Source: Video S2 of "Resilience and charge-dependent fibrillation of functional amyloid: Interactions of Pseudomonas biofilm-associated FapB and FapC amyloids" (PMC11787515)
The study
The authors purify histidine-tagged FapB and FapC, the two amyloid-forming proteins of Pseudomonas aeruginosa PAO1 biofilms, and test in vitro how each forms fibrils, alone and with the other. There are no cells in the movie.

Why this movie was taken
It follows samples that had already begun to assemble before they met. Each labelled protein was incubated separately for 24 h at 37 °C in the dark, then the two were mixed 1:1 (50 µM, pH 7) and filmed for about 6 h at 37 °C by confocal microscopy (100× objective) at the bottom of the well. Green is FapC labelled with Cyanine5; red is FapB labelled with Cyanine3; yellow/orange is where the two signals overlap. The authors call the bright objects aggregates, because the resolution cannot separate fibrils from less ordered material. Single merged panel; scale bar 20 µm; printed clock (h:min:s) runs from 0:40:01 to 6:00:01 in the usable frames. Time-lapse images were corrected for photobleaching.

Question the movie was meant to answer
When separately preincubated FapB and FapC are mixed, how are the two signals distributed relative to each other, and does this change over time?

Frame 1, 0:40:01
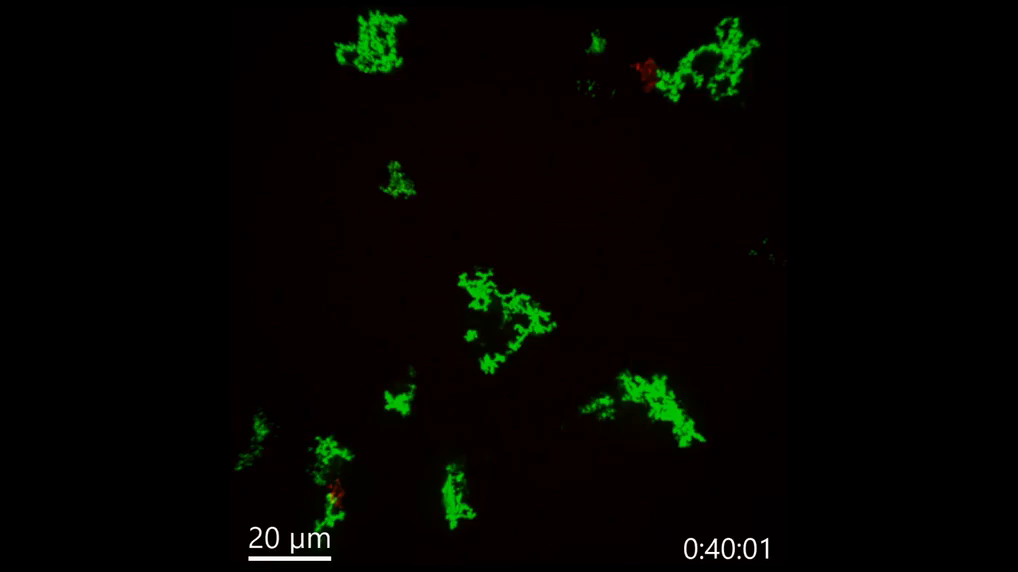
FapC and FapB are secreted *Pseudomonas* proteins that stack into cross-β amyloid fibrils and stiffen the biofilm matrix. From other work, FapC is the main fibril subunit and FapB a minor one, often proposed to nucleate FapC. In cells, export through the outer membrane normally controls where they assemble; here the purified proteins have only each other, the buffer and the well bottom. Because each had 24 h alone, the mixture should hold preformed assemblies plus any remaining soluble protein. The test is whether these exchange subunits, seed or coat one another, or merely stick together.

At 40 min, FapC is already extensively aggregated into branched, open clusters up to about 25 µm across, a form that suggests smaller pieces joined on contact and stuck without compacting. FapB appears in only two small, dimmer clusters, yet both abut FapC; one shows a small patch of overlap, while the other lies beside its FapC neighbour. Most FapC clusters carry no detectable FapB, so the two populations are still largely separate. The contacts could reflect affinity or chance collision and settling. FapB may also remain soluble or in assemblies too small or dim to detect, since the two dyes' brightness does not directly compare protein amounts.

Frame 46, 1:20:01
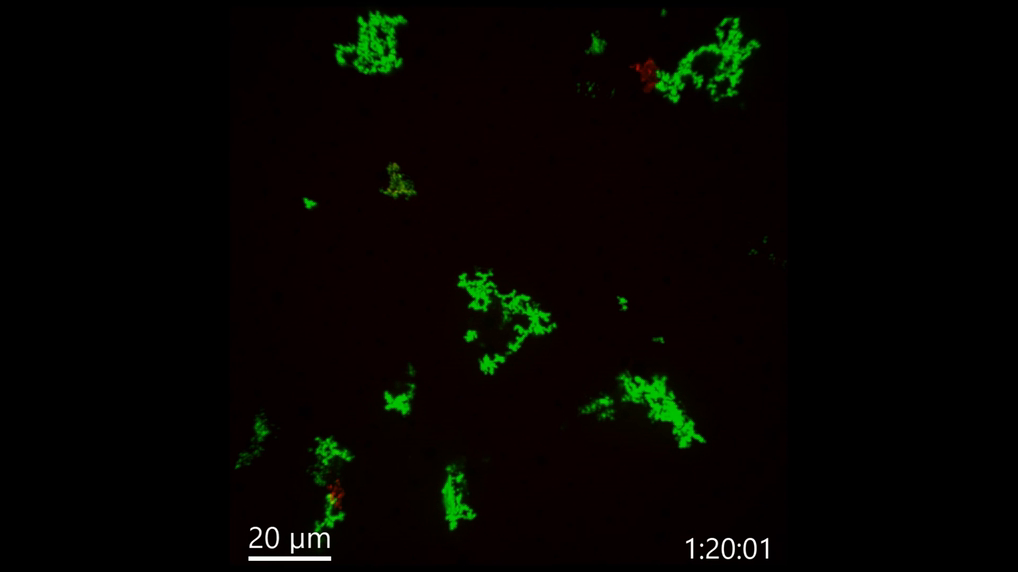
FapB is now accumulating on one preexisting FapC aggregate, the loose, dimmer one above and to the left of the central cluster. The FapB signal is faint at 1:00 and clear by 1:20, speckled through the aggregate while its outline stays the same. That fits FapB binding piecemeal to a standing FapC scaffold better than a large FapB cluster landing on it. The two original FapB clusters do not shrink or dim, so the supply is probably soluble FapB or assemblies too small to see. Surface adsorption and templated FapB growth would look alike here.

FapC signal on the same aggregate has already dropped by about a fifth, so part of the shift could be Cyanine5 fading or turning into a Cyanine3-like emitter. Other dim, loose FapC clusters also fade a little without gaining FapB, so fading alone does not bring FapB signal, and looseness alone does not explain why this aggregate is first.

A few small FapC clusters also appear by 1:00, already at full size, and then stay put without growing, so they probably settled from solution rather than nucleated in place. The large FapC clusters keep their shape, and the earlier FapB–FapC contacts do not spread, so touching alone has not led to visible mixing.

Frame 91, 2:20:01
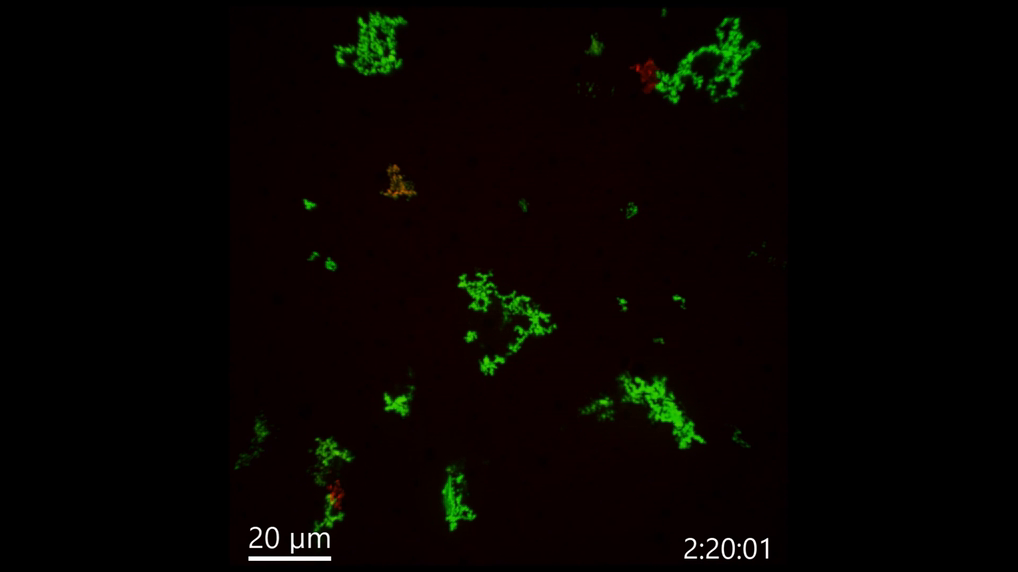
FapB keeps building up on the same loose FapC aggregate, which shifts steadily from mixed at 2:00 to FapB-dominated by 2:20 while its outline holds. The gain is gradual and follows the existing branches, so FapB is probably binding or growing along a standing FapC scaffold. FapC signal there has halved since 0:40, perhaps from masking, Cyanine5 loss or conversion, or subunit loss. A slight FapB rise over the whole field may come from bleaching correction or dispersed protein, but it is far too small to explain this change.

The rest of the FapC population is just starting to follow: by 2:20 the small cluster near the top and the lower-left clusters carry weak FapB signal, and the central and lower-right ones a trace, while the upper-right and lower-central clusters show almost none. The loose aggregate is therefore ahead of the others rather than the only one able to mix.

New small FapC clusters appear by 1:40 and 2:00 with little or no FapB, so an hour or more in the mixture has not coated all FapC. None enlarges, which again fits settling. Most stay put, but one that came down at 1:40 changes shape and shifts by a few micrometres over the next hour's scans up to now, as a loosely attached flake would. The large clusters and the two FapB contacts persist without further mixing at the contact itself.

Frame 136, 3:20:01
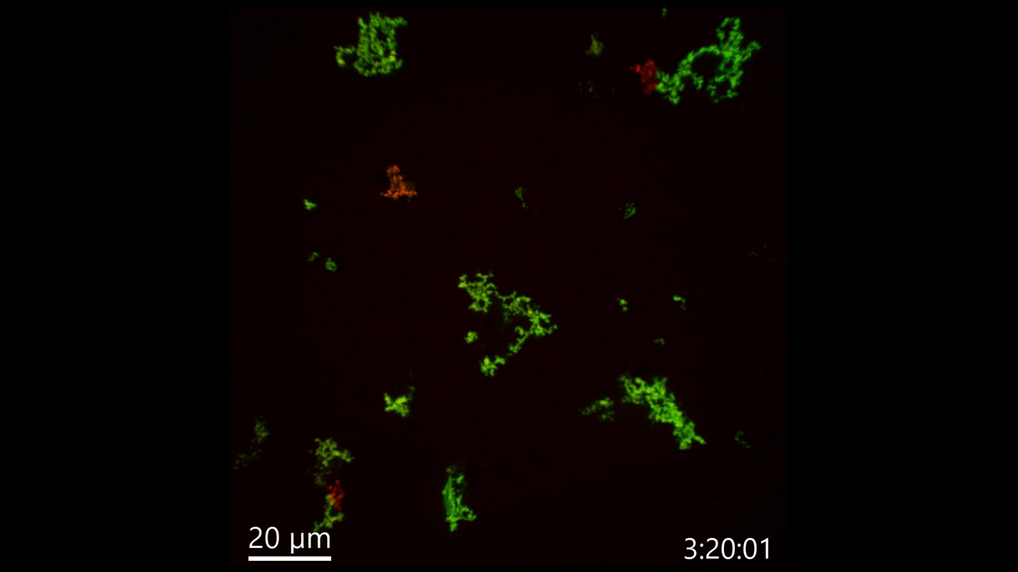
FapB signal is now spreading onto most of the FapC population, so the earlier selectivity looks more like a difference in timing than a fixed divide. The central, upper-left, lower-left and large lower-right FapC clusters, weak or blank at 2:20, are plainly mixed by 3:00 to 3:20, when FapB makes up roughly a quarter to a third of their displayed signal. It rises along whole branches rather than advancing from the two FapB clusters, which neither shrink nor dim, fitting supply from dispersed FapB.

The shift remains uneven: the upper-right cluster and most of the lower-central one stay FapC-dominated, although the latter's loose tip is ahead. The early loose aggregate becomes still more FapB-dominated. Packing is not a good general predictor, since other open, dim clusters are no further along than the dense ones. Outlines hold, suggesting a thin coat or incorporation rather than new outgrowth.

FapC signal falls in every cluster, by about 40% in the upper-left one. Cyanine5 bleaching, or its conversion to a shorter-wavelength emitter, could therefore make part of the apparent FapB gain. Bleaching correction alone is a poor explanation: the FapB-only clusters stay nearly constant, and most of these FapC clusters had no FapB signal at the start for a correction to magnify.

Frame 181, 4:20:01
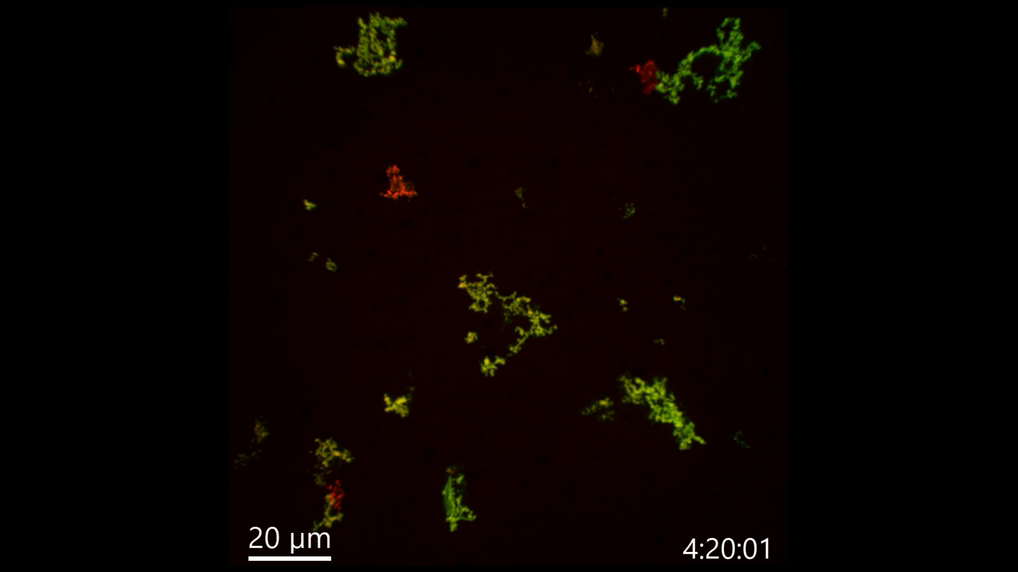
FapB signal keeps gaining on FapC across the whole population at a strikingly similar pace. The upper-left, central and lower-left clusters go from moderately to strongly mixed, the large lower-right cluster rises with them only a little behind, and the early loose aggregate is almost entirely FapB-dominated. The upper-right and lower-central clusters rise by about as much in this hour as the others do, so they look delayed by the better part of an hour rather than resistant. A dim FapC cluster beyond the lower-right one, which came down at 1:40, is the slowest and only now begins to show FapB.

Contact with FapB does not set the order. The upper-right cluster touches a FapB cluster yet is among the least mixed, and beside the lower FapB cluster FapC is equally mixed at every distance beyond the first two micrometres. Transfer across contacts is therefore unlikely to be the main route; dispersed FapB reaching all FapC surfaces fits better, as does a change in the FapC dye itself. No new FapB-only clusters appear, so any FapB being added is probably joining existing FapC.

Outlines still hold, so there is no visible outgrowth. FapC signal dims further as mixing rises, so Cyanine5 loss or conversion could contribute to this shared, field-wide course.

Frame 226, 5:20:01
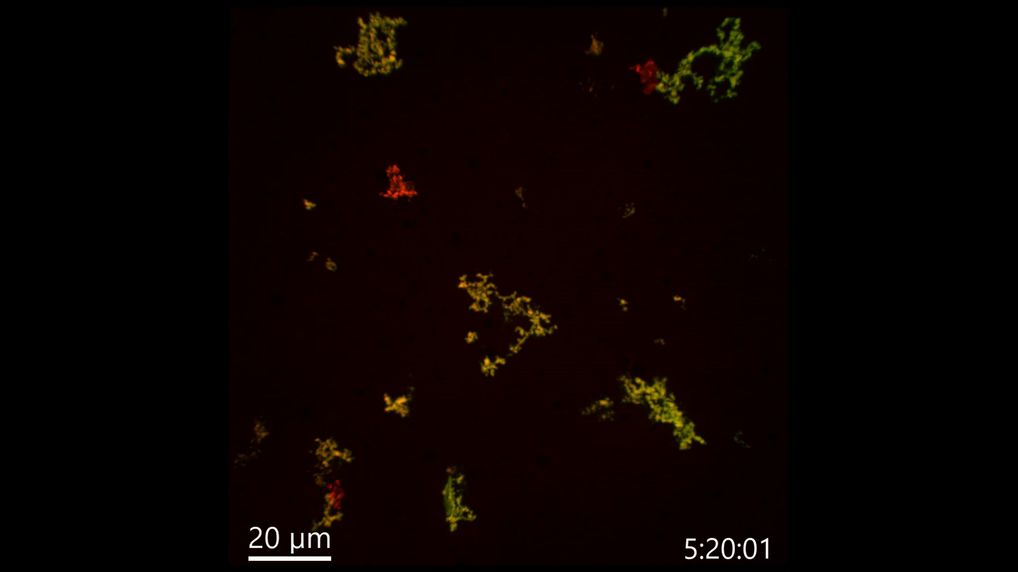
FapB signal is now unmistakable on even the slowest FapC aggregates, which supports differences in timing rather than a FapC population that excludes it. The upper-right and lower-central clusters, faintly mixed an hour ago, are clearly mixed, while the central, upper-left and lower-left ones pass from FapC-leaning to FapB-leaning. The early loose aggregate changes little, as if near a plateau.

Timing also differs within aggregates. In the lower-central cluster, a smooth, sheet-like part stays slightly behind its branches and further behind its loose tip. In the upper-right cluster, the arm nearest the FapB cluster leads the far lobe. That could mean short-range supply from FapB, but the decline is gradual over some 15 µm and no such gradient surrounds the other FapB contact. In the study's companion movie, aggregates toward this same side of the field also lag, so uneven illumination is a good alternative.

Outlines and FapB-only clusters hold, fitting coating or incorporation without outgrowth. FapC signal has fallen by half or more almost everywhere, including on a few faint FapC clusters that gain little or no FapB. A FapB coat masking FapC cannot account for those, so Cyanine5 is probably being lost or FapC subunits are leaving; conversion of Cyanine5 could also supply some of the apparent FapB.

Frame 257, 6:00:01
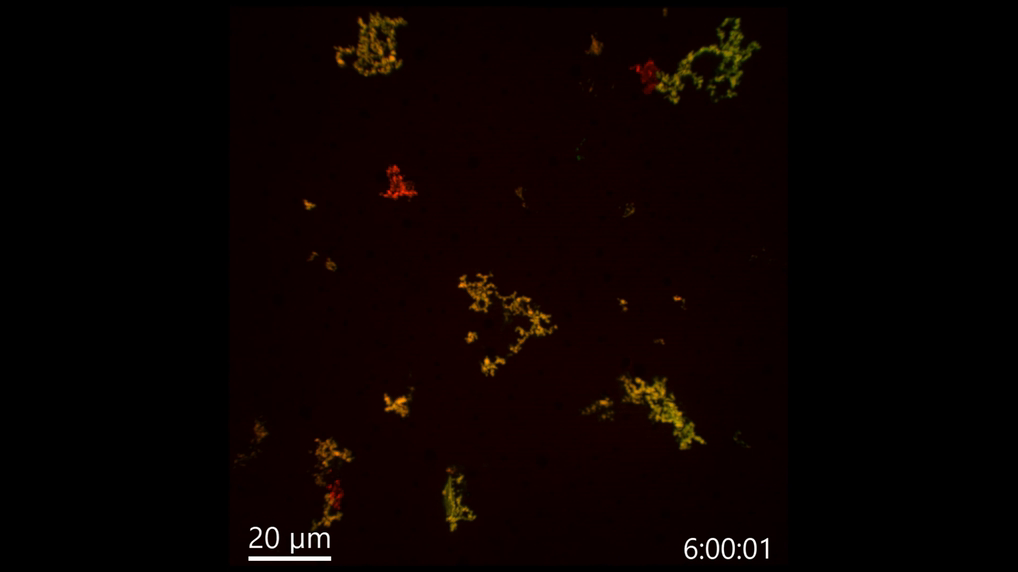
FapB signal continues to rise relative to FapC on the standing FapC aggregates, but more slowly, and aggregates still differ at 6 h. Most now show more FapB than FapC signal, including the central and upper-left clusters; the lower-right one has just crossed over, slightly further at its upper end. The far lobe of the upper-right cluster and the faint cluster beyond the lower-right one remain the most FapC-rich. FapC signal is down by more than half everywhere since it was first seen. The two original FapB clusters gain no FapC, so the visible change is one-way, and stable outlines still argue against outgrowth.

A tiny FapC cluster appears at 5:40 below the upper FapB contact, then stays put. It carries almost no FapB, although older clusters just as dim show FapB clearly, so size alone does not explain it. It may be newly assembled, but it has probably shared the solution for hours. The companion movie repeats this many times: FapC clusters landing between about 8 and 17 h arrive nearly free of FapB beside mixed neighbours, and those that stay then change over the following hours. FapC in suspension is therefore not being coated at any comparable rate. The change seems to need time at the imaged surface, which points to light-driven Cyanine5 loss and conversion, or to binding that happens only there. Cyanine5 is known to convert under red light into emitters near 570 to 610 nm that mimic co-localisation (PMC8246296).

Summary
FapC and FapB are *Pseudomonas* amyloid proteins that, from other work, stack into cross-β fibrils, with FapC the main subunit and FapB a minor one often proposed to nucleate it (PMC9268375). At 0:40, FapC already forms branched, open aggregates, while FapB is visible in only two small clusters, both touching FapC. FapB signal then rises on one loose FapC aggregate, clearly by 1:20, and dominates it by 2:20. Other FapC aggregates begin faintly around 2:00 to 2:20, most are plainly mixed by 3:20, and the slow large ones follow about an hour behind. By 6:00 most show more FapB than FapC signal, still unevenly. Outlines barely change, and small FapC clusters that appear later do not grow, so they probably settled. FapC signal meanwhile falls by more than half on every aggregate, while the FapB-only clusters stay nearly constant. If the signal reports protein, dispersed FapB is joining standing FapC scaffolds. But newly landed FapC is free of FapB even after hours in the mixture, so light-driven loss and conversion of Cyanine5 is a serious alternative for much of the shift.

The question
The movie answers this partly. The two signals begin largely separate (0:40), with FapB beside FapC and one small patch of overlap. They then increasingly coincide along existing FapC aggregates: one by 1:20, most by 3:20 and nearly all by 5:20 to 6:00. The extent differs between and within aggregates, and the two original FapB clusters gain no FapC. The change in relative signal is therefore clear: FapB signal rises and FapC signal falls. Its cause is not: FapB coating, incorporation or templated growth, and FapC dye loss or conversion, cannot be separated without single-protein controls. Bleaching correction alone does not explain it, since the FapB-only clusters hold steady. Resolution also cannot show mixed fibrils.

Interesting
1. FapC clusters arrive unmixed. Those appearing by 2:00 mix later, within an hour or two for most, and the 5:40 arrival carries almost no FapB at 6:00. In the companion movie, clusters landing at 8:40, 14:40 and 17:20 also arrive nearly free of FapB and change only afterwards. Mixing seems to need time at the well bottom or repeated illumination rather than time in solution. Yet the 2:00 arrivals catch up with older clusters, so exposure may not be the whole story. The pattern is fairly sure, the cause unsure. Cyanine5 is known to convert to shorter-wavelength emitters (PMC8246296). Test: image unexposed fields at 6 h, and Cyanine5-FapC alone in both channels.

2. One loose FapC aggregate leads all others by about an hour and ends far more FapB-rich. Other loose, dim clusters do not share this, so open packing is not enough; this one may differ in composition, surface or dye. The lag of the upper-right cluster may instead reflect its place in the field. The lead is sure, its cause unknown. Test: add fresh FapB to loose and compact FapC, with dyes swapped, and measure each channel.

3. The change is one-way: FapB clusters gain no visible FapC and neither shrink nor dim. FapC may offer binding sites that FapB aggregates lack, or little free FapC may remain; dye conversion, which turns Cyanine5 signal toward Cyanine3, would also run only this way. Low confidence in the cause. Test: add soluble FapC to washed FapB aggregates, and the reverse.

